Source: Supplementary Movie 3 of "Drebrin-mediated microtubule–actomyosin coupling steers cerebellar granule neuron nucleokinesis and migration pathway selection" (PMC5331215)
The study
The authors use live high-resolution microscopy and functional perturbations in mouse cerebellar granule neurons to ask how the microtubule and actomyosin cytoskeletons work together during neuronal migration. Drebrin, a protein that binds actin filaments and the microtubule plus-end protein EB3, is their entry point.

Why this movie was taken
It is part of the descriptive lattice light-sheet imaging of otherwise unperturbed neurons. Granule neurons from postnatal day 7 mice were cultured in conditions that recapitulate radial migration and imaged 18-24 h after transfection. Green is GPI-pHluorin, which labels only the outer surface of the plasma membrane; red is drebrin E-2xKO1. Single panel, two colours merged; each frame is a deconvolved maximum-intensity projection through the whole cell depth (0.2 µm steps). One stack every 17 s; 161 frames, so about 45 min if each frame is one stack. No clock is printed. Scale bar 2 µm. Other labelled cells are partly in view; the direction of migration is not marked.

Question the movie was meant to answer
Where is drebrin relative to the plasma membrane in a migrating neuron, and does its distribution change over time as the cell moves?

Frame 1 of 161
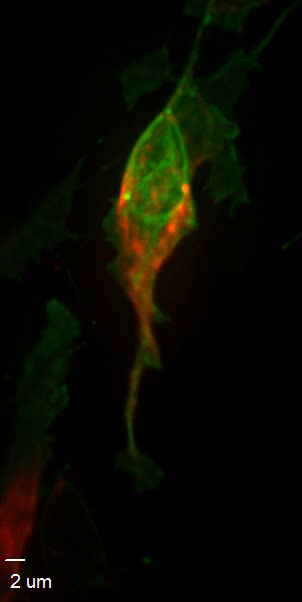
This is a cerebellar granule neuron, probably caught between steps of its saltatory migration. In such cells, a leading process explores ahead, the centrosome and cytoplasm move into its swollen proximal part, and the nucleus follows in a jump. Microtubules linked to the centrosome and actomyosin contractility both contribute, and drebrin could couple them because it binds F-actin and the plus-end protein EB3. GPI-pHluorin reports the outer cell surface, so the movie asks where drebrin sits beneath that surface and whether it shifts as the soma advances.

The neuron is already polarised. A tapering soma, about 7 µm wide, gives rise to a thick process that narrows and ends in a small, thin lamella resembling a growth cone, while a slender process leaves the opposite pole. The thick process is probably the leading one, though only movement will confirm it. Drebrin is enriched along both flanks of the soma where it meets this process and through the process's proximal part, in streaks and patches just inside the membrane. It is sparse at the opposite pole and in the terminal lamella, so it does not simply follow membrane. Patches over the soma could lie at the upper or lower cortex, since depth is projected. The nucleus is unlabelled, and probably fills the rounded soma.

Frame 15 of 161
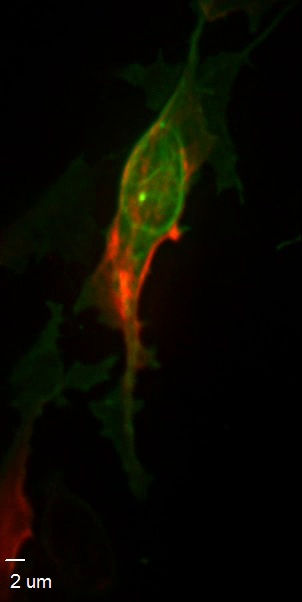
The neuron has begun to advance: over about four minutes, the rounded soma and presumably its nucleus shift roughly 1.5 µm toward the thick process, supporting its identity as the leading process. As they move, drebrin reorganises ahead of them. Its scattered streaks consolidate into a dense patch in the proximal process and a thin band along the opposite flank, where the broad shoulder draws in to a smooth concave edge. That shape suggests a cortex under tension, probably actomyosin, though myosin is not labelled; cytoplasm flowing forward could also reshape it.

Drebrin becomes more concentrated locally, but without an actin marker we cannot separate recruitment from compaction of actin already there. Meanwhile, a lamella spreads beside the proximal process, partly folds back, then spreads again, at first nearly free of drebrin. New lamellae also flank the distal shaft, again drebrin-poor. Drebrin therefore favours the cortex in front of the soma over freshly protruded membrane.

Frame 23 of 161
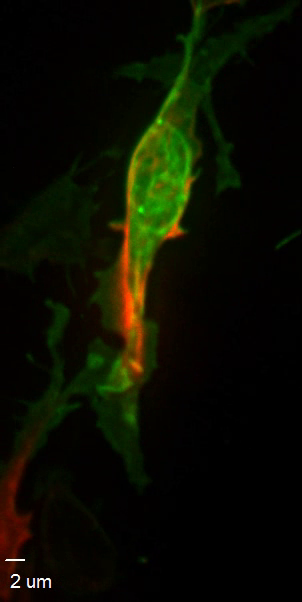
The neuron now remodels its leading process while the soma nearly pauses: over just over two minutes, the rounded nuclear region barely advances, but drebrin extends about 4-5 µm farther down the shaft. The broad shoulder collapses into a slimmer, straighter proximal process, while the formerly thin shaft beyond it thickens, with little advance of the tip. Cytoplasm and cortical actin have therefore probably moved forward ahead of the nucleus, the preparatory phase of two-stroke migration, though the centrosome is unlabelled.

Drebrin also changes sides. The band along the concave flank fades early, while scattered patches on the opposite flank merge into one long cortical cable, suggesting that these actin assemblies turn over within a minute or so. Sliding of existing filaments or local rebinding could both extend it. Drebrin persists in a spike at the soma-process junction, and a second spike appears opposite. Lamellae ruffling near the neighbouring cell's process remain drebrin-poor.

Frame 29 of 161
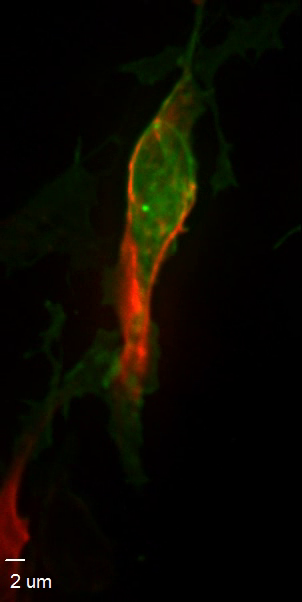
The soma is still almost stationary, but over the next 100 seconds or so the cortex ahead of it becomes organised on both sides. Drebrin on the flank that earlier lost its band joins into a continuous line, running from the soma's shoulder into the proximal process. The opposite cable broadens into a dense wedge. The change of sides noted before was therefore transient, and drebrin now brackets the funnel in front of the presumed nucleus.

The two drebrin-rich spikes at the soma-process junction shrink or flatten into these cortical assemblies, so their actin may be reused there, though local disassembly and new binding would look similar. Drebrin also strengthens along one side of the soma and edges roughly 1-2 µm farther into the leading process. A smooth, tapered funnel would suit contractile actomyosin preparing to move the nucleus, but no traction is visible yet. The side lamella folds, respreads and then shrinks; its outer part stays drebrin-poor.

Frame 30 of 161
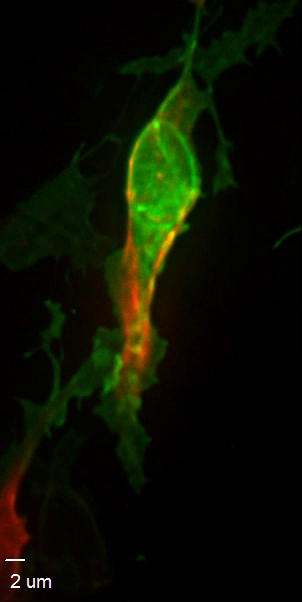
The neuron holds its poised state: over this single interval, nominally 17 s, the soma and presumed nucleus barely move, and drebrin still lines both sides of the funnel ahead of them. GPI-pHluorin nearly doubles in this neuron and in its neighbours together, while drebrin-KO1 changes by only a few percent in either cell. That suggests a change in acquisition or display of the membrane channel, so the shift in their balance is not evidence that drebrin left the cortex or moved into the membrane.

The lamellae change more. One beside the proximal process appears broader, those around the distal shaft reshape, and the terminal lamella probably extends by up to 1 µm, though brighter membrane signal exaggerates their spread. All remain drebrin-poor. Rapid actin assembly probably drives this ruffling, while the drebrin-bearing flanks keep their position. The small protrusion at the soma's shoulder persists with little drebrin beyond its base, so it has not been fully absorbed into the cortical band.

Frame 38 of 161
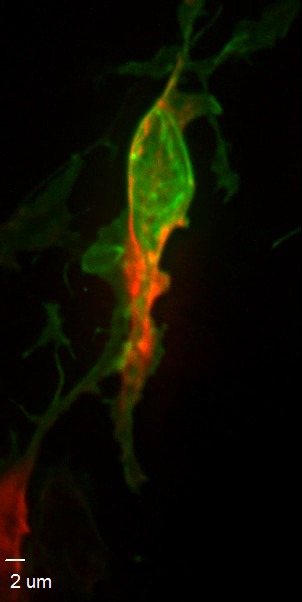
The soma slips back instead of advancing: over roughly 2¼ minutes its rear margin moves about 1.5 µm toward the trailing process, its widest part recedes less, and the cell body becomes longer and slimmer. The tapered funnel noted earlier was therefore not about to pull the nucleus forward. Perhaps rearward tension briefly outweighed grip in front, but neither adhesion nor myosin is labelled.

Drebrin first sharpens into smooth cables on both flanks of the funnel. Then the cable opposite the large side lamella becomes scalloped and sprouts spikes, and a drebrin-filled bulge emerges from the proximal process. Local actin assembly could drive this bulge, or contraction could squeeze it out. Drebrin can thus enter some protrusions, although the side lamella spreads, folds into a membrane-rimmed ruffle and shrinks while staying drebrin-poor. Drebrin also becomes clearer at the soma's rear and along the trailing process, so its front bias is relative. The leading tip gains little ground as its lamella narrows.

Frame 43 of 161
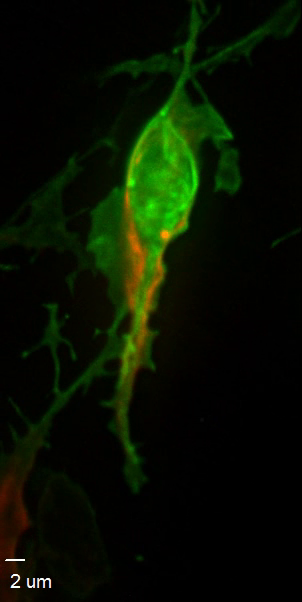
The soma stops slipping but does not yet recover ground: over roughly 85 s its rear pole stays within about 0.2 µm, while its front fills out into a rounder shoulder above a narrowing proximal process. Cell contents are probably settling toward the funnel within a stationary cell body; relaxation after the backward slip would do this without active traction.

The drebrin-filled bulge shrinks back into its flank, so that protrusion lasted only a minute or two. The two flanking bands slim and now border a more drebrin-poor core, and the patch farther down the shaft fades. At the shoulder, a streak condenses into a compact focus under 1 µm wide, perhaps an actin node or a spike seen end-on. Drebrin also dims in the neighbouring cell, so absolute loss cannot be inferred, though the trailing process appears to lose more than the front flanks.

The side lamella unfolds into a broad sheet, then partly ruffles and flattens again, still drebrin-poor. The leading tip barely moves.

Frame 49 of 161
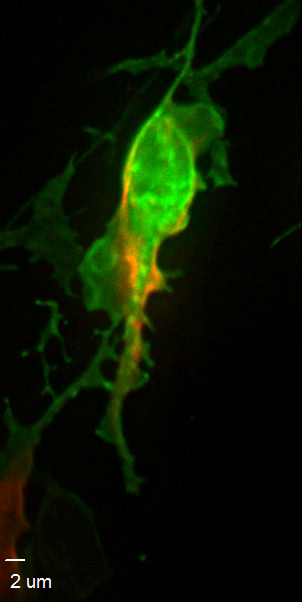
The soma stays put for about 100 seconds while the cortex ahead of it is rebuilt, so the settling seen before has not become traction. Two small protrusions, at the shoulder and on the same flank of the proximal process, begin as membrane with drebrin only at their base. Within roughly 20-40 s, drebrin fills much of each, leaving a thin spike largely bare. Membrane thus appears to lead, with drebrin probably binding actin as those filaments mature, though cortical actin could also be pushed outward.

On the opposite flank, the smooth cable thins beside the soma and breaks into an irregular patch as the funnel's neck widens, perhaps because cortical tension eases. Drebrin gathers where the flanks converge, then spreads along the shaft. The compact shoulder focus is lost within about 35 s, arguing against a stable node.

The side lamella curls into a membrane-rimmed ruffle, then reopens, still drebrin-poor. The leading tip does not advance.

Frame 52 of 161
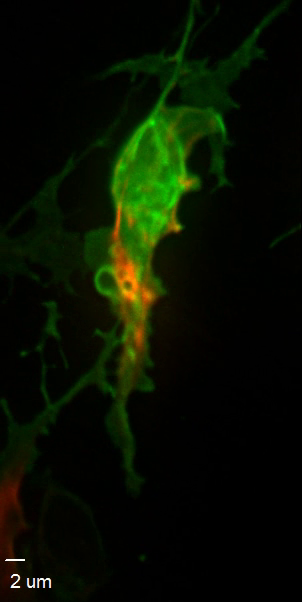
The soma swings about 1 µm sideways, toward the flank bearing the side lamella, within roughly 50 s, and its rear pole moves forward by about 0.8 µm at the same time, mostly in the last two stacks. The cell body is therefore moving again after its slip and pause. The drebrin cable on that flank stays nearly straight as the soma bulges past it, so it now crosses the cell's face rather than tracing its outline. This is what a taut actin bundle would do, though tension is only inferred.

The side lamella spreads, raises a bright rim, then folds back into membrane loops. One loop overlaps the drebrin-rich proximal process; by the next stack a smaller drebrin-poor hole, under 1 µm wide, sits there inside a drebrin-rich surround. A closing circular ruffle or macropinocytic cup would fit, but projection cannot show whether it sealed, or whether loop and hole are the same structure.

On the opposite flank, the rounded shoulder protrusion sharpens into a drebrin-rich point, and drebrin fills a short protrusion farther back on the soma that began mostly as membrane, repeating the membrane-first order. The leading tip holds still.

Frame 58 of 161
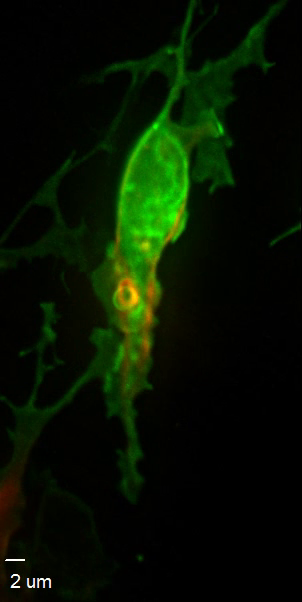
The soma straightens and eases forward: over about 100 seconds it swings back from the side lamella, its rear pole advances about 0.5 µm, and its outline becomes a smooth ellipsoid tapering into the process. The drebrin cable that crossed its face dims and thins along the flank, so loss of a taut bundle could have allowed this recoil, though tension remains inferred. Drebrin again lines both sides of the proximal process around a poorer core. It dims in the neighbour too, so the pattern is safer to read than the absolute loss.

The membrane loop and drebrin-rimmed hole lie side by side for about a minute, so they are probably separate openings, although both could belong to one folded sheet seen in projection. The loop shrinks and folds inward over the process, the two merge, and drebrin ends up in a ring about 2 µm across, overlapping a membrane rim. A maturing macropinocytic cup would fit; bright pHluorin argues that it has not acidified, and projected overlap remains possible.

One shoulder protrusion is absorbed; the other flattens into a membrane flap above a drebrin streak. The leading tip extends nearly 1 µm.

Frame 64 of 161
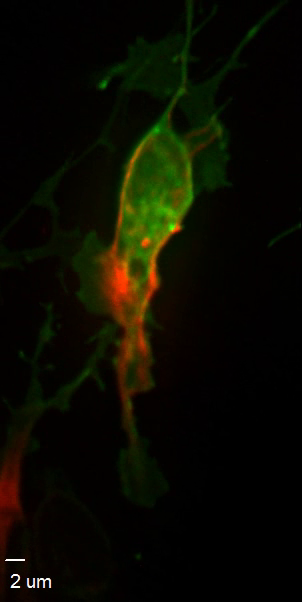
The neuron appears to have internalised a fluid-filled vacuole, strengthening the macropinocytic-cup reading. Over about 35 s the ring opens into a round, hollow structure roughly 2 µm across, with membrane and drebrin rimming it. Its drebrin then retreats to the side facing the lamella and is mostly gone from the rim by the end, as expected if actin disassembles after closure. The vacuole drifts inward, then moves about 2.5 µm toward the soma in the last 35 s, shrinking slightly. Dynein or cytoplasmic flow could carry it. Its pHluorin rim fades, which would suit acidification, but membrane signal falls everywhere while drebrin brightens in the neighbour too, so this is not proof.

Drebrin gathers in a broad patch on the flank beside it, perhaps partly actin shed from the rim, and lines the distal shaft more clearly. The shoulder flap condenses into a drebrin-rich point. The terminal lamella roughly doubles in width, still drebrin-poor, while its tip gains about 0.5 µm and the soma scarcely advances.

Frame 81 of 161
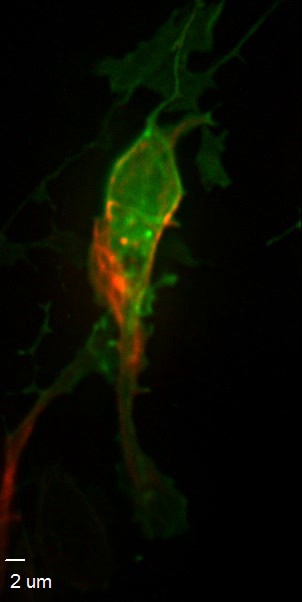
The leading process lengthens ahead of a soma that lags: over nearly five minutes its tip gains more than 3 µm as the terminal lamella spreads, whereas the rear pole ends less than 0.5 µm forward. The rear does try to follow: it moves up about 1.3 µm in the first three minutes, then slides back about 1 µm within the next minute. Traction or rear contraction was therefore not sustained. Drebrin follows along the distal shaft to the base of the terminal lamella, which stays drebrin-poor.

On the side-lamella flank, drebrin's diffuse patch spreads outward and resolves into lengthwise strands as the lamella draws back. Drebrin now fills much of a region it previously avoided. Branched protrusive actin may be reorganising into bundles, although thinning of the sheet could also expose bundles already there.

The vacuole persists just ahead of the presumed nucleus, mostly without a drebrin coat, and becomes less distinct only at the end. On the opposite flank a drebrin-poor membrane loop curls up, then collapses into an irregular protrusion, so not every ruffle needs much drebrin.

Finally, as the rear slips back, a seam of membrane and drebrin grows from one flank across the soma, between the smooth, probably nuclear region and the vesicle-rich cytoplasm. It could be a cortical fold or an early constriction.

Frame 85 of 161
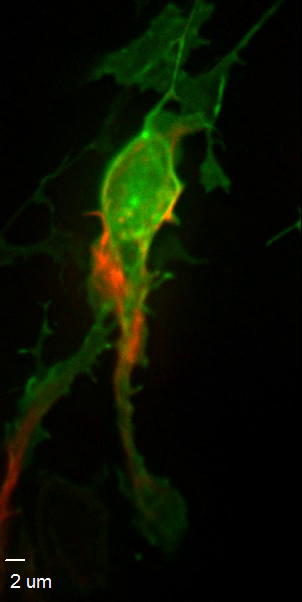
The soma's smooth, probably nuclear part bulges forward. Over roughly 70 s its front moves about 2 µm into the vesicle-rich cytoplasm, until only the vacuole and a few vesicles lie just ahead. The rear pole barely moves, so the nucleus may be deforming or sliding within the soma rather than the whole cell body advancing. Vesicles that lay in front now overlap this region in projection, as if displaced around the nucleus.

The seam across the soma breaks up within about 35 s, so it was a transient cortical fold, not an early constriction. A short drebrin bar appears near its former position, then fragments and fades, suggesting short-lived actin.

On the side-lamella flank, the end of one drebrin-rich strand bends outward into a spike as the bulging soma reaches it, probably by being pushed aside or by polymerising. Drebrin stays strong along the flanks. The vacuole, faint earlier, is clear again, so it had not collapsed.

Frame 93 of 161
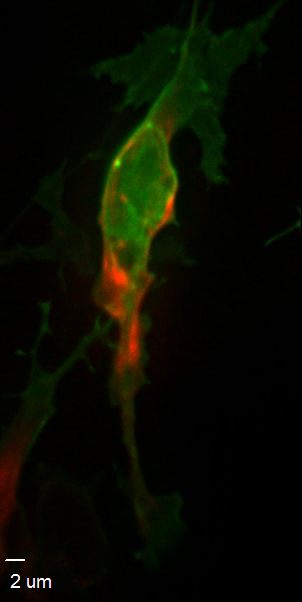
The soma again loses ground while the leading process still lengthens, so the forward bulge of its presumed nuclear region did not become a lasting advance. Over roughly 2¼ minutes the rear pole recedes by about 1 µm and tapers into the trailing process, while the front stays near the vacuole. The smooth region also appears to draw back, and vesicle-rich cytoplasm reappears between it and the vacuole. At the other end the terminal lamella narrows but sends a small point forward, so the tip gains a further 1-1.5 µm. The cell is being drawn out at both ends. A broad membrane sheet, drebrin-poor, spreads beside the trailing process; if it belongs to this neuron, its adhesion could help pull the cell rearward.

Several drebrin foci appear near the soma's front and mostly vanish within about 50 s, suggesting brief actin patches, possibly on vesicles or the projected cortex. The spike on the side-lamella flank shortens to a stub and is absorbed; the opposite spike flattens into a cortical streak. The drebrin-rich side patch also compacts against the process as its outer membrane withdraws. Drebrin thus returns to smooth flanks bracketing the funnel, as before, and stays strong in the proximal shaft. A pHluorin-bright focus, perhaps a vesicle, appears on the soma's rear flank.

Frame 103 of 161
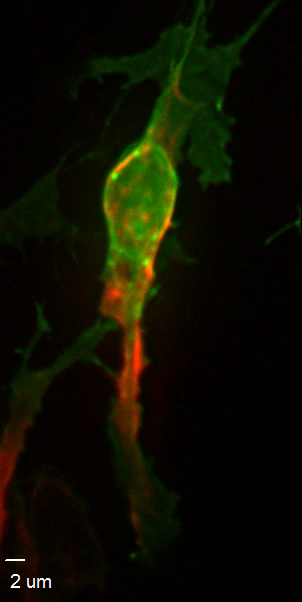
The soma now makes a clearer, steady advance: over nearly three minutes the rear of its presumed nuclear region and the vacuole ahead both move about 1.5 µm, so the cell contents travel together rather than bulging as before. The leading tip stays put, so the soma closes on it, while the rear leaves a longer cytoplasmic cone toward the trailing process. The shoulder spike barely moves as the soma slides past, then shrinks, suggesting that it was anchored locally.

Drebrin moves ahead too. It extends roughly 3-4 µm down the shaft, settling as flanking bands around a poorer core, while the side patch thins into a small bulge after briefly enclosing a drebrin-poor pocket. Actomyosin pulling from the front would fit, but drebrin also lines the soma's rear shoulder, so pushing from behind remains possible. New foci scatter across the soma, probably in the overlying cortex or on vesicles. The distal shaft widens with fresh, drebrin-poor lamella.

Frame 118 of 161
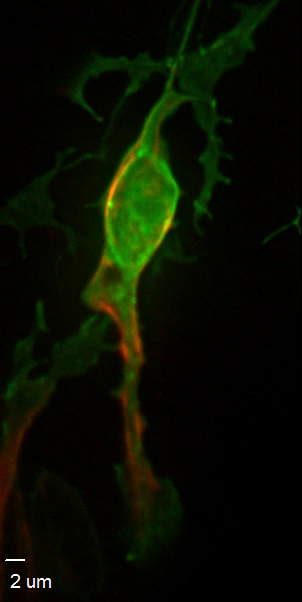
The soma inches forward again, mostly in the second half of this roughly four-minute interval, after a slight early slip. The rear of the presumed nucleus gains about 1-1.5 µm, but the vacuole ahead gains only about 0.5 µm and shifts aside. The nuclear region therefore crowds into the funnel, and the soma takes on a lemon shape, while the leading tip holds.

Drebrin now makes a long band behind the soma's widest part, running back along one flank into the trailing cone as that cone slims to a neck. A contracting rear cortex could squeeze contents forward, strengthening the pushing option, though a rear merely stretched by traction would look similar. The drebrin-poor sheet beside the trailing process collapses into a spiky strip only late, so its retraction did not start the advance.

Ahead, the side bulge spreads into a pointed flap with drebrin left mainly at its base and front edge. Drebrin's shaft bands thin and reach the base of the terminal lamella. Scattered foci on the soma come and go; dimming in the neighbour too makes absolute loss uncertain.

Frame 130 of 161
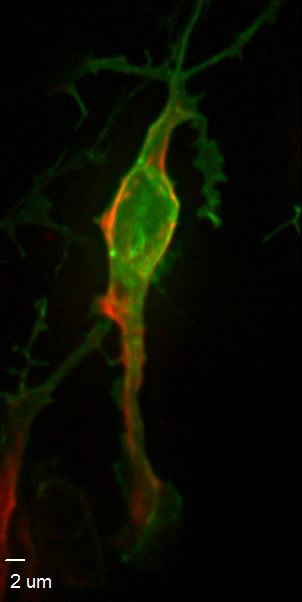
The soma creeps forward in two small steps: over nearly three and a half minutes it gains about 0.5-1 µm, slips slightly, then recovers the ground, for a net advance of roughly 1 µm. The vacuole moves about 1.5 µm ahead of it and grows less distinct, while the leading tip stays put.

The rear cortex reorganises first. A membrane web fills beside the trailing cone with diffuse drebrin, which then condenses into a cable as the cone slims. With drebrin now on both rear flanks during the second step, squeezing from behind remains plausible, though passive stretch under front traction could align actin similarly.

Ahead, drebrin outlines the side flap, which then retracts into a dense drebrin-rich knot. On the soma's flank, a slender spike becomes a drebrin-filled wedge. Both fit actin consolidating after protrusion, though drebrin also brightens in the neighbour.

A pHluorin-bright focus travels about 5 µm forward along that flank, far outpacing the soma. It could be a vesicle or a membrane patch carried by flow, so membrane and drebrin's cortical band need not move together.

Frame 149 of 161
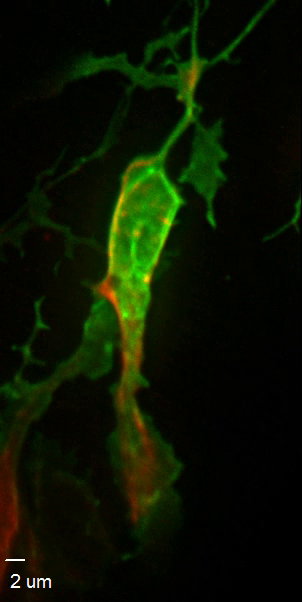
The neuron empties its trailing cone without jumping forward. In roughly the first 2½ minutes of about five, the cone narrows to a thread as drebrin clears from it and gathers in a swelling at the branch point several micrometres behind. The inner rear contour of the presumed nuclear region creeps up by about 1 µm, in two small steps, and its front by no more than that, while its widest shoulder gains no ground. Emptying the cone thus brings slimming and a slight, uneven shift rather than translocation. That weakens rear squeezing as sufficient for advance.

Drebrin's dense wedge beside the soma spreads rearward into a thin arc over the rear pole. A drebrin-poor pocket opens beneath it as the inner membrane contour moves forward, suggesting a cortical fold left behind.

Ahead, the distal process fans out to about 7 µm and drebrin fills its core in lengthwise strands, leaving the margins poor; the tip holds. The knot flattens, then forms a point where the neighbour's sheet spreads. The pHluorin focus crawls, then a second, fainter one appears about 4 µm ahead while the first is still visible; in the next stack only a bright focus remains, slightly farther forward. Either two vesicles are involved or one fast vesicle was caught twice within a stack, so a single leap cannot be assumed.

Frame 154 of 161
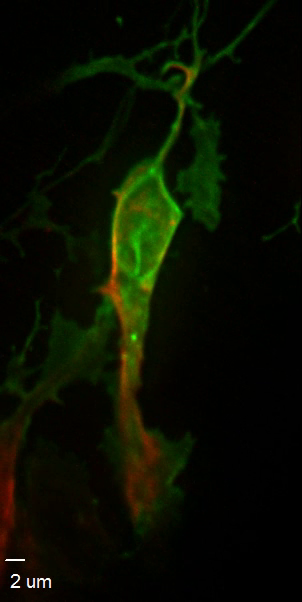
The soma now shifts its bulk forward rather than merely stretching: over about 85 s its widest shoulder gains roughly 1.4 µm, while the rear pole and the front of the presumed nuclear region barely move. Contents are probably packing toward the funnel. A lengthwise pHluorin line over the nuclear region becomes more distinct and joins its rounded front edge, forming a hook; surface membrane may be folding there, possibly because of compression.

Drebrin still lines the front flanks and the side knot, so this shift needs no obvious redistribution there. The rear arc persists over its drebrin-poor pocket and sprouts a short drebrin-rich spike. At the branch point behind, membrane curls outward first, then drebrin fills the curve as the swelling thins, repeating the membrane-first order.

The pHluorin focus waits, jumps, then advances again, about 2.3 µm in all, supporting motor-driven vesicle transport. The distal lamella extends sideways, drebrin-poor, without tip advance.

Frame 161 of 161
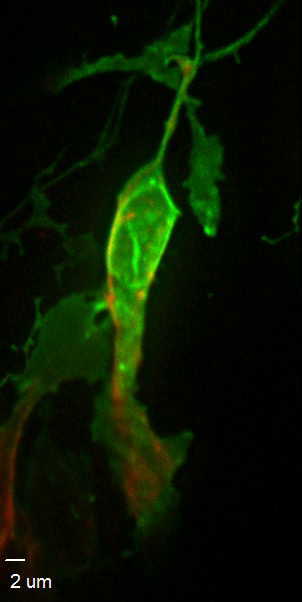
The movie ends with the soma creeping forward rather than jumping: over about two minutes, the inner rear contour gains roughly 1.1 µm and the front of the presumed nuclear region about 0.6-0.8 µm, while the pointed shoulder stays put, perhaps anchored. The rear is therefore catching up, and the nuclear region shortens slightly. The lengthwise membrane line persists, so any fold over the nucleus is stable for minutes. The leading tip holds.

Drebrin turns over faster. The rear spike is absorbed within 35 s, a bar over the soma appears and shrinks, and the side knot flattens, then re-forms smaller as the neighbour's sheet meets it. The curl behind recedes amid a spreading drebrin-poor sheet.

The pHluorin focus drifts about 1.5 µm back, pauses, then appears roughly 4.5 µm ahead in one interval, with nothing left at its old place. If it is one vesicle, this reversal favours microtubule motors over bulk flow.

Overall, drebrin stays biased toward the cortical flanks and leading process, and now also fills the core of the distal fan, though its assemblies change within minutes; new lamellae are mostly drebrin-poor. This movie shows no simple match between drebrin redistribution and advance.

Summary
Migrating granule neurons extend a leading process, fill its proximal part with cytoplasm and move the nucleus in behind. Actomyosin and microtubules share this work; drebrin could link them, but this movie labels neither myosin nor microtubules. The neuron advanced about 1.5 µm by 4 min, paused while drebrin extended down the shaft (4-8 min), then slipped back by about 10.5 min. It regained about 1.7 µm between 13.5 and 18 min. Drebrin cables on the funnel's flanks formed, broke up and re-formed within minutes, while the side lamella ruffled and apparently internalised a vacuole by 18 min. From 18 to 26 min the leading tip gained about 6 µm, while the rear pole moved up and slid back twice over without keeping much. A more sustained advance followed: about 1.6 µm around 26-29 min, then small steps to the end, with the tip holding. The trailing cone emptied by about 39 min with little immediate gain. By 45 min the soma had gained roughly 7 µm, nearly 6 µm of it after 26 min, through uneven creeping with reversals rather than one large jump.

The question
The movie answers partly. Location is fairly clear: drebrin concentrates just inside the membrane along the soma's front flanks and in the leading process, while new lamellae contain little (frames 1, 38, 64, 103). It is not exclusive to the front, appearing also at the rear and over the soma. Its distribution does change: cables come and go, and drebrin spreads distally, reaching the fan by frame 161. Its overall centre, however, stays 12-15 µm ahead of the rear pole, so the bulk travels with the cell. Timing is unclear. Drebrin moved ahead while the soma paused (frames 15-23) and alongside advance (93-103), so no consistent order or cause emerges. Projection and shared brightness changes limit depth and intensity readings.

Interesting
First, a membrane loop and a drebrin-rimmed ring preceded a vacuole about 2 µm across, which moved toward the soma (frames 52-64). This could be macropinocytosis, with drebrin on the closing actin cup. Confidence is moderate; single z-planes, fluid dextran and an F-actin marker would test it.

Second, several protrusions began as membrane and filled with drebrin 20-40 s later (frames 43-52, 149-154). Drebrin may bind actin as it matures, or arrive with displaced cortex. In the companion F-actin and drebrin movie, a side protrusion is often rich in F-actin yet poor in drebrin relative to the shaft, though not in every frame; in migrating olfactory neuroblasts drebrin is likewise confined to the bases of filopodia (PMC4422745). So little drebrin need not mean little actin. The order is moderately certain, the mechanism uncertain. Imaging F-actin with drebrin, including an actin-binding mutant, and inhibiting Arp2/3 could separate these.

Third, most of the soma's advance came after the leading process had lengthened (frames 64-93, then 93-161), and drebrin's share behind mid-soma rose from about 13-20% to 24-28% from frame 103 on. In olfactory interneurons, process extension raises membrane tension and triggers actomyosin contraction at the rear (PMC11790904); in granule neurons, leading-process actomyosin traction is emphasised (PMC4289176). One cell and one cycle cannot choose between them. Confidence is low; myosin imaging and local inhibition at front or rear would help. The late lengthwise pHluorin line over the presumed nucleus is weaker evidence of compression, because similar lines crossed the soma early on (frames 1-15, 30-43), when it was not squeezing forward steadily.

